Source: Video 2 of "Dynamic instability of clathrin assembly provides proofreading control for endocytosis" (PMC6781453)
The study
The authors rebuild clathrin-coated pit formation outside the living cell. They shear cultured PTK2 cells by sonication, leaving basal plasma membrane sheets on glass, strip off the endogenous clathrin with Tris-HCl, add brain extracts, and ask how coat assembly and cargo capture are related.

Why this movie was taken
It follows a cargo protein in the basic reaction. The sheets come from cells stably expressing the transferrin receptor tagged with the fluorescent protein pHluorin (TfR-pHluorin), and are incubated with porcine brain cytosol. Only the TfR-pHluorin signal is shown, in one panel, by TIRF microscopy, which lights only a thin layer next to the glass. The grey scale appears to be inverted (darker means more signal); this is judged from the frames, not stated. One frame every 5 s; the printed clock runs from 0 to 900 s. In the described time-lapse method, the pump delivering the reaction mixture is set to begin 10 frames after imaging starts. Scale bar 10 µm.

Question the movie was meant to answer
Does the distribution of transferrin receptor on the membrane sheets change during incubation with cytosol, and if so how, when and where?

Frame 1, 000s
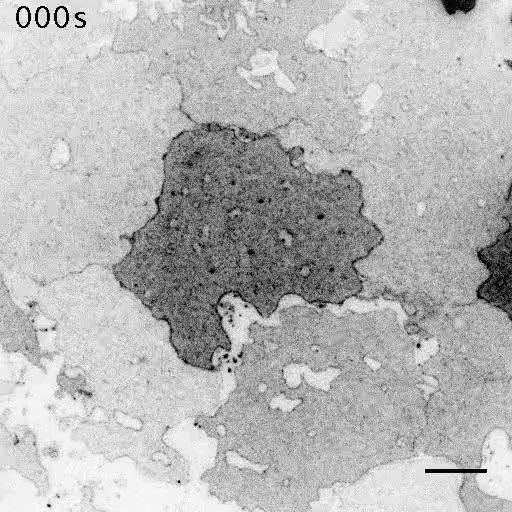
The system is the inner face of the PTK2 basal plasma membrane, opened by sonication so that soluble proteins can reach it. In living cells, transferrin receptor diffuses in this membrane until AP2 binds the tyrosine-based motif in its cytoplasmic tail; AP2 also binds PIP2 and recruits clathrin, which gathers receptor into pits for uptake. Here the tails face the solution, while pHluorin, presumably on the extracellular domain, faces the glass at near-neutral pH and should fluoresce. Stripping has removed the endogenous clathrin, so brain cytosol must supply coat proteins. The test is whether receptor already in the membrane is then redistributed into clusters.

At 0 s, before the pump is due to start (about 50 s), receptor is spread mostly evenly within each sheet, as expected for molecules not held by coats. Neighbouring sheets differ in signal, probably because the cells expressed different amounts; the central sheet is among the richest. Its few scattered puncta could be leftover clusters, attached vesicles or small folds, and they set the baseline for anything new. Stronger signal along its margin probably reflects folded or curled membrane. Gaps within and between sheets mark missing or unattached membrane, and spots within some gaps are probably membrane fragments.

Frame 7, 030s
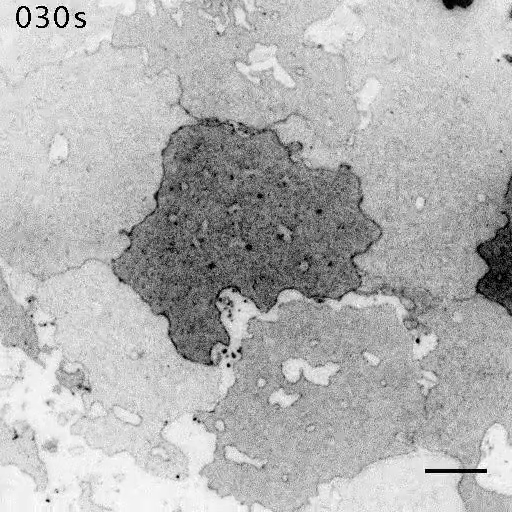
The receptor has not visibly redistributed, as expected if no coat proteins are yet available to hold it: the pump is not due to start until about 50 s. The signal between puncta stays even in the central sheet and its dimmer neighbours, and no new clusters form and persist. If the receptor diffuses here at rates typical of membrane proteins, 30 s would let it travel a few micrometres, enough to meet and fill active traps if there were any. Their absence suggests that stripping left few sites able to gather more receptor, though steady, even signal alone cannot prove that the receptor is mobile.

The larger puncta in the central sheet keep their places relative to one another and to the sheet's holes, so they are probably fixed structures, such as leftover clusters or attached vesicles, rather than assembling pits. The sheet margins also hold their shape, giving a stable baseline for the reaction.

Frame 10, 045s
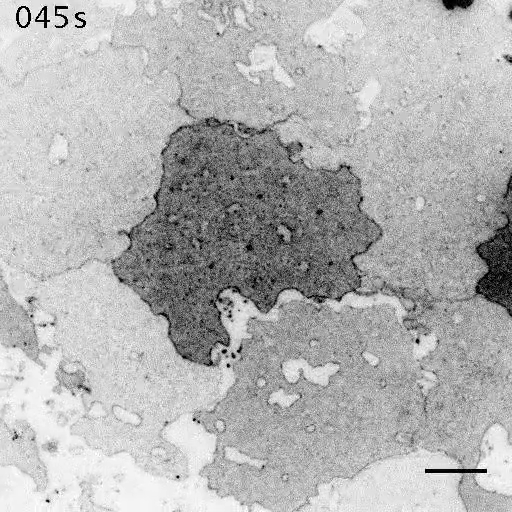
The receptor is still not being gathered anywhere. Its signal stays even within each sheet, and the fine graininess in the central sheet changes from one frame to the next without any spot steadily gaining intensity, so it is more likely noise than nascent clusters. The larger puncta persist in place, and the sheet margins and holes keep their shape, so the membrane is neither visibly tearing nor retracting.

This is about the last moment before the pump is due to start, at roughly 50 s, and cytosol will then need some further time to reach the sheets. The stripped membrane has therefore shown no visible clustering of receptor by itself over 45 s. Lasting new puncta that appear later would point to something supplied by the cytosol, probably AP2 and clathrin, though only a run without cytosol would exclude slower spontaneous clustering.

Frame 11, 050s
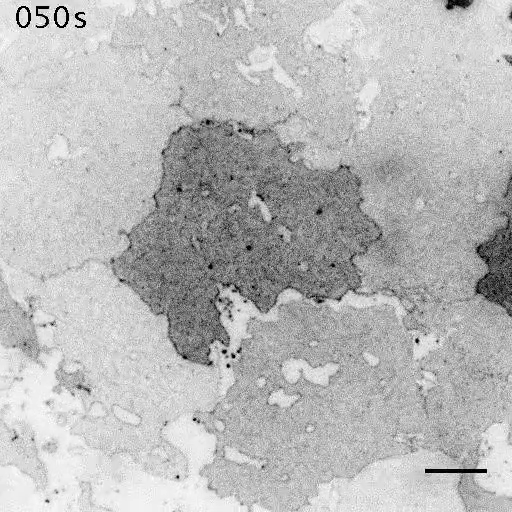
The membrane sheets are now mechanically disturbed, most likely because the pump has started and fluid is moving across them; receptor is not yet being gathered broadly. A narrow slit free of receptor signal opens inside the central sheet within one 5 s interval, beside an existing spot, and some gaps in neighbouring sheets change shape. That is too abrupt and local for receptor simply diffusing away, so the membrane probably tore or lifted from the glass.

The strong receptor signal along many sheet margins also weakens, which fits loose folds being flattened, washed away or pulled out of the thin illuminated layer. The sheet interior dims slightly and looks less grainy; a focus shift could contribute, as could a change in pH around pHluorin.

Several large puncta stay in place and one becomes prominent in the upper left of the central sheet. Without similar spots across the sheets, it could be attached or rolled membrane rather than the first coat.

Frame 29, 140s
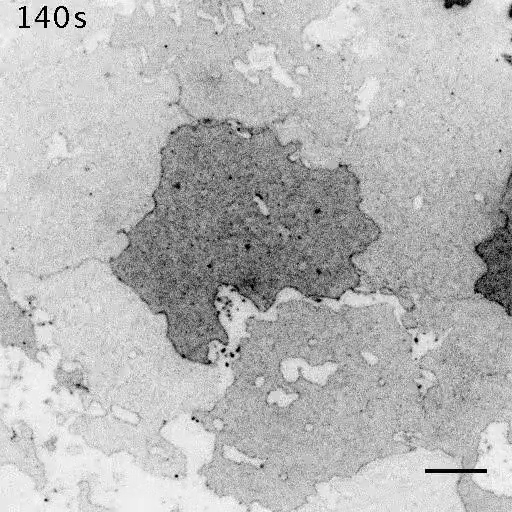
The receptor still shows no widespread clustering some 90 s after the pump was due to start. Its signal remains largely even within each sheet, and the fine spots in the central sheet's texture are too faint and changeable to count as new pits; in the dimmer membrane below and to the right, faint spots only just begin to exceed the noise. Late arrival of cytosol is probably not the whole reason. In a companion movie with labelled clathrin, coat spots appear within about 15 s of the solution reaching the sheets. If the same holds here, coats may already be present but too small, or too newly formed, to have gathered visible receptor.

The membrane instead settles after the disturbance. The central slit shrinks to about half its area, from 6 to 3 µm², and a small gap beside it gradually fades, so fluid membrane is probably resealing or reattaching to the glass.

Most large puncta hold their places, but one near the lower right of the central sheet wanders about 3 µm before steadying, so not all are fixed as earlier notes implied; it may be a loosely tethered vesicle. Blurred patches that come and go are probably material drifting in solution, not receptor gathering in the membrane.

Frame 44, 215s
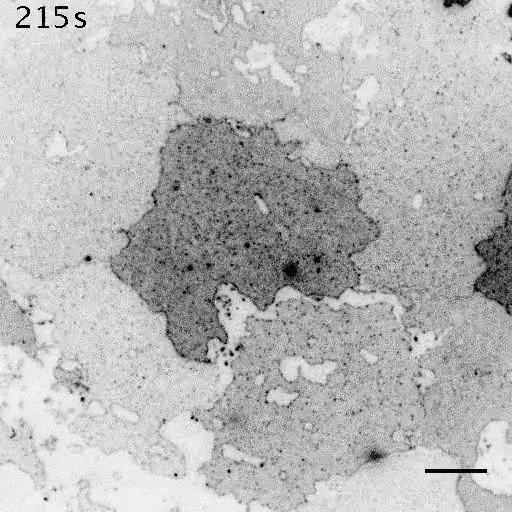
Receptor is now being gathered into many small clusters across the membrane, the first broad redistribution in this movie. The dimmer sheets below and to the right lead, with faint puncta emerging at about 140-150 s; the central sheet follows at about 165-180 s, and clusters grow more numerous and distinct in all of these through 215 s. The bare gaps gain no comparable field of puncta, so the clusters form in the membrane rather than settling everywhere from solution.

The gradual rise, beginning some 90 s after the pump was due to start, fits AP2 and clathrin from the cytosol nucleating at many sites and trapping diffusing receptor. Coats are not labelled, so this remains an inference. Signal between puncta persists, so much receptor is still unclustered. Puncta are sparse in the left sheets and absent from the sheet directly above, although that sheet is not clearly poorer in receptor than the responding sheet beside it. Its delay therefore points to slower coat assembly rather than simply less receptor.

A few much larger spots appear abruptly, including one in the lower central sheet by 215 s; these are probably vesicles or aggregates landing, not growing pits.

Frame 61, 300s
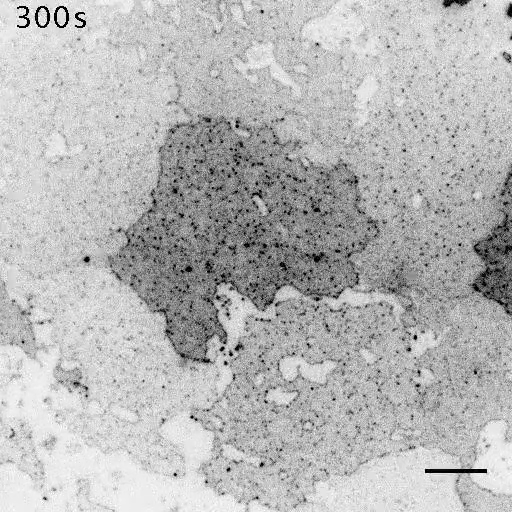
Receptor clustering has moved from onset into steady growth. Puncta that were faint at 215 s gain signal over the next 85 s and new ones join them, with no sudden wave. Over 80% of the central sheet's strong clusters keep their sites, as expected if receptor is held at fixed places, probably AP2-clathrin coats that enlarge and capture more receptor as it diffuses past. In the central and lower sheets the diffuse signal falls by a few percent while the sheet's mean signal stays within about 1%, so receptor is being redistributed within the membrane rather than added or bleached.

Clusters now also appear faintly in the left, upper-left and upper sheets, so the reaction there was later rather than absent. Clusters in the sheets below and to the right carry about as much signal as those in the receptor-rich central sheet. Relative to the diffuse receptor around them they are about twice as enriched, so local receptor supply does not set how much each site collects; coat size or adaptor number probably matters more.

Plenty of signal remains between puncta, so capture is still partial. The sheet outlines and holes barely change, arguing against membrane rearrangement as the cause.

The large spot in the lower central sheet was gone by 230 s, and another appeared briefly over a bare gap near 245 s, so these were probably passing debris, unlike the spot near the left tip, which stays.

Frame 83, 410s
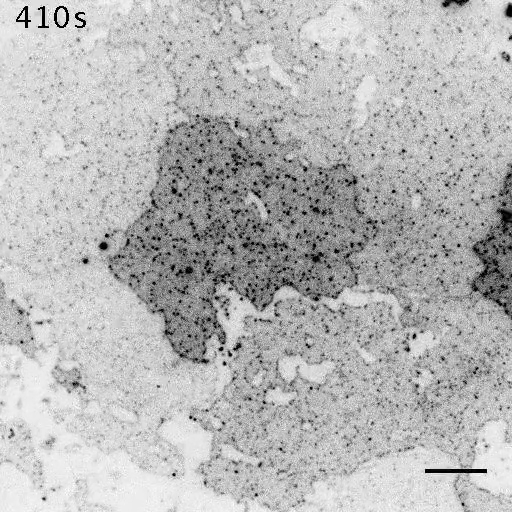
Receptor capture continues across most of the membrane, but one sheet has already turned to loss. In the central sheet clusters gain contrast from 300 to 410 s; many keep their positions while further puncta fill in between them. The late sheets now catch up: puncta become clear in the left and upper-left sheets, in the membrane above, and at the lower right, so the weaker response there was largely a delay. In the sheet directly below the central one, growth has reached a plateau.

In the dim lower-left sheet, many small clusters were present at 300-330 s and now fade and thin out, while its diffuse signal stays. It shares the solution with its gaining neighbours, so a general shortage of coat proteins or ATP does not easily explain this. A difference in the sheet itself, such as its PIP2, may let AP2-clathrin traps come apart sooner; dimming of deepening clusters as they leave the illuminated layer is another possibility. Elsewhere, stable sites suggest that traps hold receptor; exchange of individual molecules would not show here. Signal between puncta remains substantial, so capture is still incomplete.

The central slit lengthens and curves from about 340 s, doubling to about 6 µm², so the membrane has not simply resealed as suggested earlier; local tension or retraction probably reopened it. The large spot arriving beside the sheet's left tip by 320 s is probably an attached vesicle or aggregate.

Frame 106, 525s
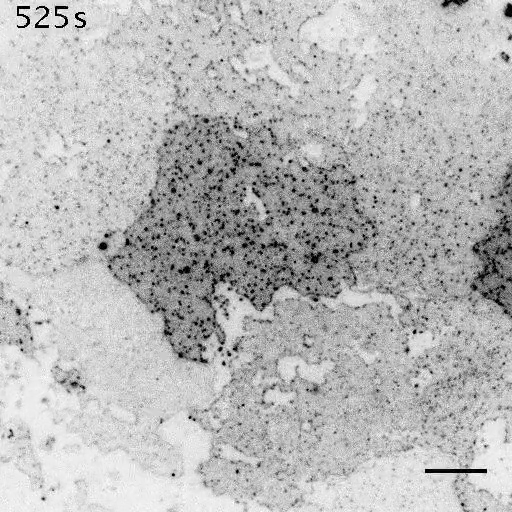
Receptor capture now diverges more widely between sheets. In the receptor-rich central sheet, clusters keep strengthening and most hold their positions, while the membrane between them becomes slightly paler. The sheet's mean signal barely changes, so bleaching contributes little and traps, probably AP2-clathrin coats, are still drawing receptor from the diffuse pool. The left and upper sheets, which started late, are also still gaining.

In the sheet below, by contrast, many puncta gradually fade, especially from about 460-485 s, leaving a smoother signal. The membrane to the upper right begins to lose clusters too, and the lower-left sheet loses nearly all that remained. The coats there may be disassembling and releasing receptor, perhaps through auxilin and Hsc70 in the cytosol. Alternatively, clusters may be carried inward on deepening invaginations, out of the thin illuminated layer, or may bud off. The diffuse signal remaining there argues against the whole sheet being lost, but a slight local lift or focus change could also hide faint clusters.

A pale gap opens near the central sheet's upper right margin by 470 s and persists, and the central slit grows further, probably local tearing or detachment. One of the spots beside the left tip blurs and disappears, as expected for loosely attached material.

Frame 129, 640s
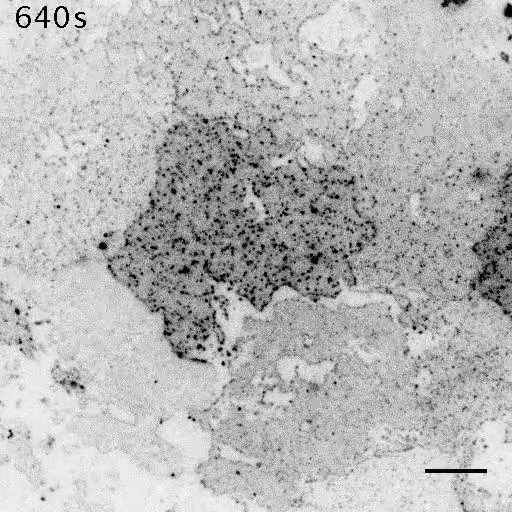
Receptor clusters are now held very differently by neighbouring sheets. The central, left and upper sheets keep or still strengthen theirs, while the sheet below becomes almost smooth from 525 to 640 s and puncta thin out in the membrane to the right and upper right. Because the lower sheet keeps sharp holes and edges beside crisp clusters in the central sheet, simple defocus is now a weaker explanation. Loss is slow at each site: a typical cluster below takes about a minute to fade, whereas scission should remove it within a frame or two. That favours gradual coat disassembly or gradual inward movement over abrupt budding. The diffuse signal there persists but does not rise as clusters go, so return of all the receptor to the membrane is not shown.

In the central sheet, nearly 80-90% of strong sites persist, but some large puncta weaken and smaller ones become apparent around them. Gain and loss of receptor traps, probably AP2-clathrin coats, may therefore be nearing balance there. The left sheet has little receptor and yet keeps its clusters, so abundant receptor is not what makes them last.

A pale gap widens near the central sheet's upper right margin by 600 s, and the slit broadens, probably further tearing or detachment.

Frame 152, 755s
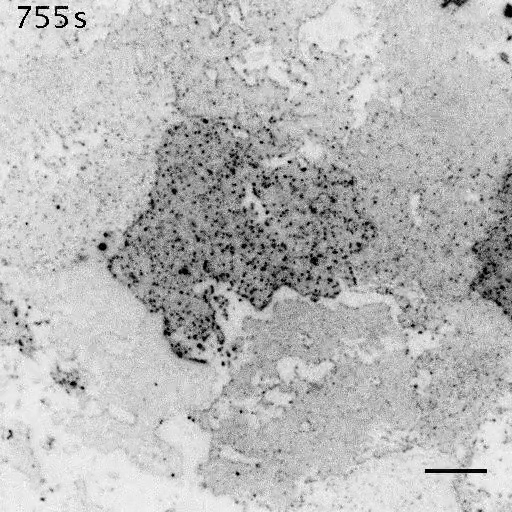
Receptor clusters are now being lost in the central sheet too, so the near balance suggested at 640 s has tipped toward net loss. From about 670-700 s its puncta gradually become sparser and fainter, most clearly on the left and at the lower left, where the membrane between survivors looks smoother. Many sites farther right persist, including several of the largest. The left and upper sheets, which were still gaining or holding clusters until about 640 s, turn to loss as well, so decline now extends to nearly all sheets. This fits receptor traps, probably AP2-clathrin coats, disassembling faster than new ones form. ATP or free coat proteins running down could contribute at this late stage but cannot explain the earlier losses below and at the lower left. Diffuse receptor remains where puncta vanish, but it does not rise as full release into the membrane would predict; bleaching, or clusters moving out of the illuminated layer, could account for the missing signal.

The central sheet itself is also failing locally: the gap at its lower margin extends inward, especially by 735-755 s, and the tip of the lower lobe is pale, leaving strong signal along its edges. Membrane there is probably tearing or retracting, so that signal may be folded membrane rather than captured receptor. Gaps in the sheet above widen as well.

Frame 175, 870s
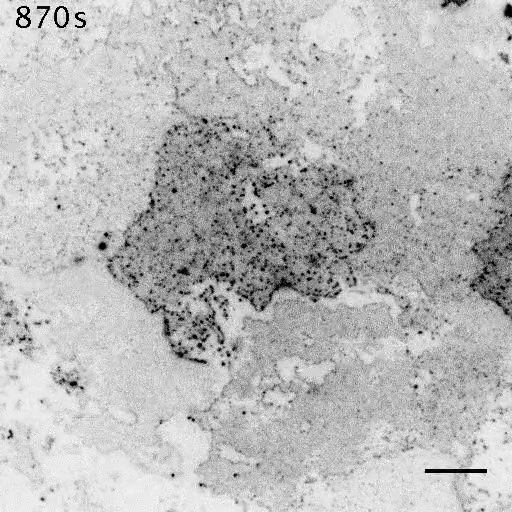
Net loss of receptor clusters now spreads through the central sheet. From 755 to 870 s its puncta gradually fade and thin out, most clearly across the left and, more weakly, in the middle, where the membrane becomes smoother while keeping its diffuse signal. Scattered puncta also fade in the membrane to the right. The slow, site-by-site decline fits traps, probably AP2-clathrin coats, coming apart faster than they assemble; typical single clusters take over a minute to fade, which is too slow for scission alone. Freed receptor is not seen directly, because the diffuse signal in the left of the sheet falls slightly over the same interval instead of rising. Bleaching, slight lifting of the sheet or inward movement of clusters could remove that signal.

Clusters survive better toward the right and lower margins and where membrane is breaking up. The central slit broadens, and puncta stand isolated inside it from about 800 s. The gap at the base of the lower lobe widens and the lobe's interior pales, yet many strong puncta remain. These are probably membrane remnants stuck to the glass: with little continuous membrane around them, receptor cannot disperse even if coats come off. Persistent puncta there therefore need not mean persistent coats.

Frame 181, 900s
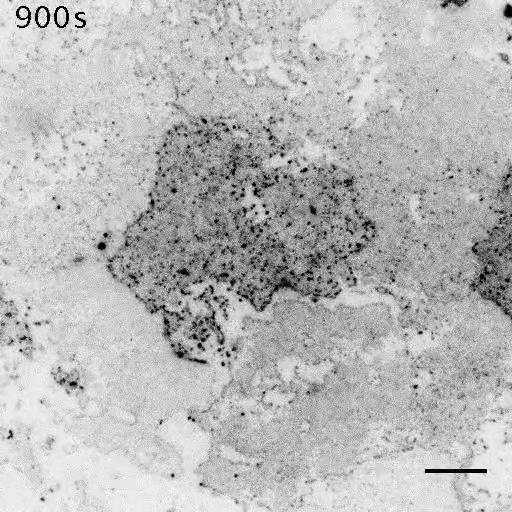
Receptor loss continues slowly to the end: over these last 30 s most clusters in the central sheet hold their places, but their average contrast keeps drifting down at about the rate seen before 870 s, so the decline has not clearly eased. The sheet below stays nearly smooth while keeping its diffuse receptor, so no new wave of traps forms there.

The isolated puncta inside the central slit also persist, which supports receptor confined to membrane remnants. In the torn lower lobe, strong puncta likewise remain while the membrane between them is pale.

Overall, receptor was even before cytosol, gathered at many sites from about 140-180 s depending on the sheet, and later in the sheet above, then declined at different times in different sheets, beginning at the lower left after about 330 s. This fits AP2-clathrin assembly followed by partial disassembly, but without a coat marker or a no-cytosol control in this movie, neither step is proven. Bleaching alone cannot explain the loss, because it would dim diffuse and clustered receptor together, and abrupt budding is a poor fit to the slow fading of single clusters. Movement of deepening clusters away from the glass remains possible.

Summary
Transferrin receptor normally diffuses in the plasma membrane until AP2 binds its cytoplasmic tail and clathrin gathers it into pits. Here, stripped PTK2 membrane sheets supply the receptor and brain cytosol should supply the coat proteins. Receptor stayed largely even from 0 to 45 s. At 50 s the sheets were disturbed, probably as flow began, and a slit opened in the central sheet, but no broad clustering followed at once. Small clusters emerged at about 140-150 s in the sheets below and to the right, at 165-180 s in the central sheet and only after about 250 s in the sheet above. As they strengthened, diffuse signal in the central sheet fell while its mean signal stayed nearly constant, as redistribution predicts. Much receptor remained diffuse. The lower-left sheet lost clusters from about 330 s and the sheet below from about 460 s, while the central, left and upper sheets kept or gained them until about 640 s and declined from about 670-700 s. The central sheet's lower lobe tore. The pattern fits AP2-clathrin assembly followed by disassembly, although coats were not labelled.

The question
Yes: receptor changes from an even distribution to many small clusters, then partly loses them. The movie answers how, when and where clearly for the gain, and partly for the loss. The frames at 0 and 50 s show the even state, 215 and 300 s show clustering within membrane rather than bare gaps, and 640 and 900 s show loss at different times in different sheets. Clusters below and to the right are, relative to surrounding receptor, about twice as enriched at 300 s as those in the receptor-rich central sheet. The cause is not shown here. In a companion movie with labelled clathrin, coat spots appear within about 15 s of the solution arriving and brighten until about 460 s, which supports coats as the traps. In other work, similar sheets carrying a membrane-anchored GFP stay even in buffer, but gain puncta over tubular invaginations when incubated with brain cytosol, ATP and GTPγS (PMC4161027). Extra membrane at invaginations could therefore add to cluster signal. During the decline, bleaching alone and abrupt budding are weak explanations, because diffuse signal largely remains and single clusters typically fade over about a minute. Coat disassembly and slow movement away from the glass cannot be separated.

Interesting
1. Adjoining sheets gain and lose clusters on different schedules. The lower-left sheet and the one below start early and fade first, while the sheet above starts last and keeps clusters longer. They share nearly the same solution, so depleted ATP or coat protein is a weak explanation for the early losses. PIP2 level may set this schedule, since AP2 opens its cargo-binding sites on membranes containing PIP2 (PMC3655264). Confidence: high for the pattern, low for the cause. Test: image PIP2 and AP2 probes together, with phosphoinositide phosphatases inhibited.

2. Receptor clusters may outlast or leave before their coats. In the companion clathrin movie, total signal falls by nearly 40% from 460 to 900 s but spot number by only about 10%, whereas receptor clusters almost vanish in some sheets here. Different runs and bleaching limit the comparison. Puncta in the slit and lobe may instead be glass-anchored remnants that confine receptor. Confidence: low for early cargo loss, moderate for remnants. Test: image clathrin, receptor and a membrane marker together on one sheet, and photobleach isolated puncta.

3. Much receptor stays diffuse even at peak clustering, and at 300 s clusters hold similar signal in sheets with different receptor levels. Coat or AP2 capacity may therefore limit capture more than receptor supply; an immobile receptor fraction is also possible. Confidence: moderate that capture is partial, low for the cause. Test: track single receptors, titrate AP2, and compare a receptor with a mutated tyrosine motif.

